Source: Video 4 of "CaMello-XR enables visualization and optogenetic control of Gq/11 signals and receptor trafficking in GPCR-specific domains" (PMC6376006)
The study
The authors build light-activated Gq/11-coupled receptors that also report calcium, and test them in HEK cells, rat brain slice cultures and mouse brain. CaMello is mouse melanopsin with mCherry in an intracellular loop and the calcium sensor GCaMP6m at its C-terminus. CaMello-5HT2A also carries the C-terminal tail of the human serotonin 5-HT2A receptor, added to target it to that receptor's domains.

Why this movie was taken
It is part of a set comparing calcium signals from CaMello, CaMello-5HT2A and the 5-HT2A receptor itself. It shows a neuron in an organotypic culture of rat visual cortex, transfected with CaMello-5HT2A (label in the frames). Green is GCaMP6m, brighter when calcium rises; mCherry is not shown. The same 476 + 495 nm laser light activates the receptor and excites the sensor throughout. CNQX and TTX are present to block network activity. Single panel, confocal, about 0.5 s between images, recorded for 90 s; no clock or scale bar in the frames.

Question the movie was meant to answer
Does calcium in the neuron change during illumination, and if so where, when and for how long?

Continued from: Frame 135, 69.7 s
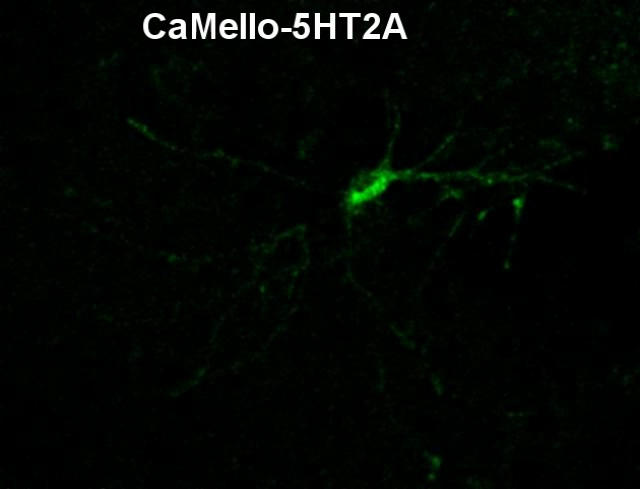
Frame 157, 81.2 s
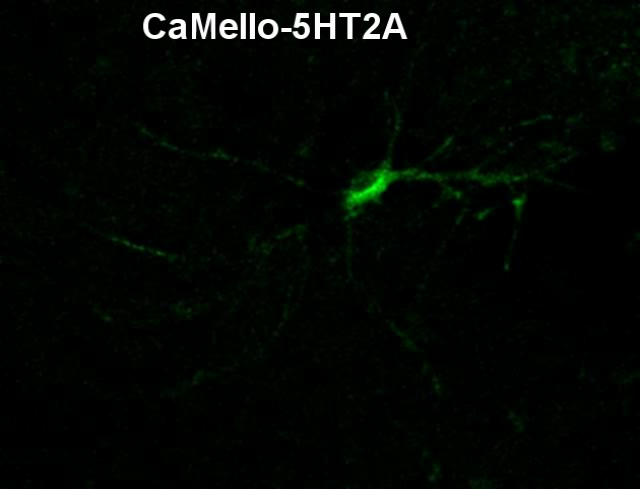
The neuron keeps releasing calcium in separate thin dendrites, and one branch fires again at its favourite place. In the branch below the thick dendrite nearest the soma, GCaMP6m brightens at the outer end from about 72.5 s, peaks near 73.4 s and is almost gone by 77 s, without running inward this time. The same outer end fired near 39 and 54 s, so its intervals are about 15 and 19 s, perhaps because its release site recovers or gathers IP3 fastest. The 54 s release relayed toward the thick dendrite and this one did not, so ignition and propagation are separate steps.

Near 72 to 73 s a thin process beside the thick dendrite, the tip of one of its daughters and an outer stretch of the thin dendrite beside it flare as well. Release in several branches within about a second may be chance, since no front links them.

In the long basal dendrite a far outer stretch ignites at 77 to 78 s and the rise then lengthens slowly toward the soma through 81.2 s. The far-side dendrite shows no further response after its release near 66 s, which again speaks for irregular re-ignition. The soma and thick stem show no clear rise.

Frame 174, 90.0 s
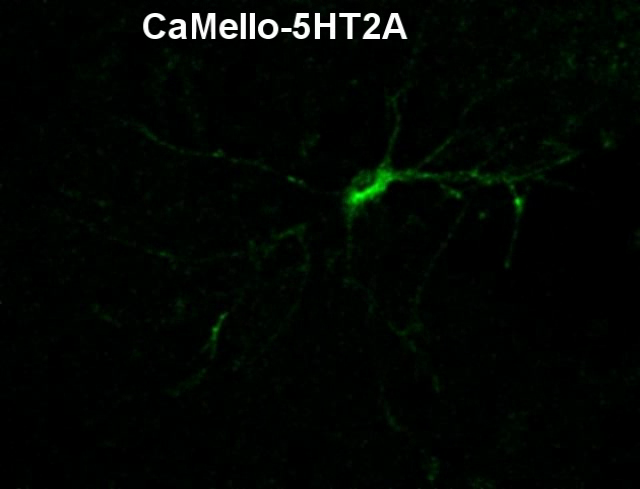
The neuron is still releasing calcium in thin dendrites when the recording ends, so 90 s of light has not silenced the pathway. The long basal dendrite's wave keeps creeping inward as its far outer part dims. The thin dendrite that leaves the soma beside the thick one re-ignites at 82.7 s near its side process, peaks near 84 s and fades slowly. In the branch descending below the thick dendrite, GCaMP6m brightens at the outer fork by 85.3 s, extends a little toward the thick dendrite by 86.4 s and is fading at 88.4 s. The branch beside it, which fired near 39, 54 and 73 s, stays quiet. Between the thick dendrite's fork and the swelling, the short connecting stretch rises from about 86 s, but the process beyond the swelling does not follow.

A basal dendrite then shows another inward relay: a spot at 86.9 s gives way to a brighter stretch about a soma length closer to the cell body by 88.4 s, still bright at 90 s. Each dendrite thus re-ignites on its own irregular schedule.

The soma and thick stem show no clear rise. IP3 probably stays high enough for local release, but not for the broad early wave.

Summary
CaMello-5HT2A makes this neuron both respond to light and report its own calcium. Light should activate Gq/11, and IP3 then probably opens calcium channels on the ER, though the movie does not test this pathway. GCaMP6m stays low for about 4.5 s, then rises in outer stretches of thin dendrites from 4.7 s. Fronts run mostly toward the soma at roughly a soma length per second. One daughter carries the wave into the thick dendrite's fork at 8.8 s; it then fills other daughters outward and reaches the soma by 11.4 s, where it stops. Basal dendrites, the dendrite below the soma and a side process follow at 12 to 20 s, some with outward spread. Two of these waves meet at the soma's lower pole, which rises about 2.5-fold from 15.6 s, peaks at 16.6 s and recovers within about three seconds; a slow front then runs outward from there into the base of the far-side dendrite until about 22 s. Each stretch dims within seconds, and by 24 to 35 s most of the neuron is near baseline. Small flares and short relays recur in separate thin dendrites until 90 s. The main soma never rises, so the response stays essentially dendritic.

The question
Yes: calcium changes during illumination, mainly in the dendrites. The movie answers where and when clearly: compare 0.0 s with 11.4 s (thick dendrite and several thin branches) and 16.6 s (basal dendrites, side process, lower pole of the soma). The main response lasts from about 5 to 24 s and is largely over at 35.4 s; local rises continue, as in one basal dendrite at 90.0 s. Background tissue and the sharpness of the soma stay steady, so focus shifts do not explain these changes. Most of the soma is below the brightness ceiling, so a large rise would have shown; a small one could be missed. In the companion movie of a CaMello neuron without the serotonin-receptor tail, the soma itself brightens more than twofold within about 3 s and stays bright, so a somatic rise is visible with this sensor when it happens; one cell each cannot show that the tail makes the difference. Without a dark period or a light-insensitive control, the movie alone cannot prove that light caused the response, and late events could be partly spontaneous.

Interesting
1. Waves start in outer thin dendrites, pass forks in both directions and fail at the soma, apart from its lower pole. Waves in hippocampal pyramidal cells also fail at the soma, where low surface area per volume dilutes IP3 and calcium (PMC6394607), although there they start at branch points. The pattern is fairly certain, the cause here is not. Test with a separate cytosolic calcium sensor, fast volume imaging and uncaging IP3 in single branches, with and without IP3-receptor block or ER depletion.

2. Branches re-ignite irregularly under constant light: the far-side dendrite near 6, 28, 53 and 66 s, and one branch below the thick dendrite near 7, 39, 54 and 73 s, often from the same outer site. ER refilling and IP3-receptor recovery may set the intervals. I am sure of the recurrence, and the spacing shows no fixed rhythm. Test with longer recordings including dark periods, a light-insensitive receptor, and an ER calcium sensor.

3. The side process's swelling and the nearby compact spot outlast the wave around them. The swelling was bright from the start, so it probably holds more sensor, but both also lose their extra signal slowly, over 10 to 20 s. Confidence in the cause is low. Test by dividing GCaMP6m by mCherry signal and imaging ER structure.

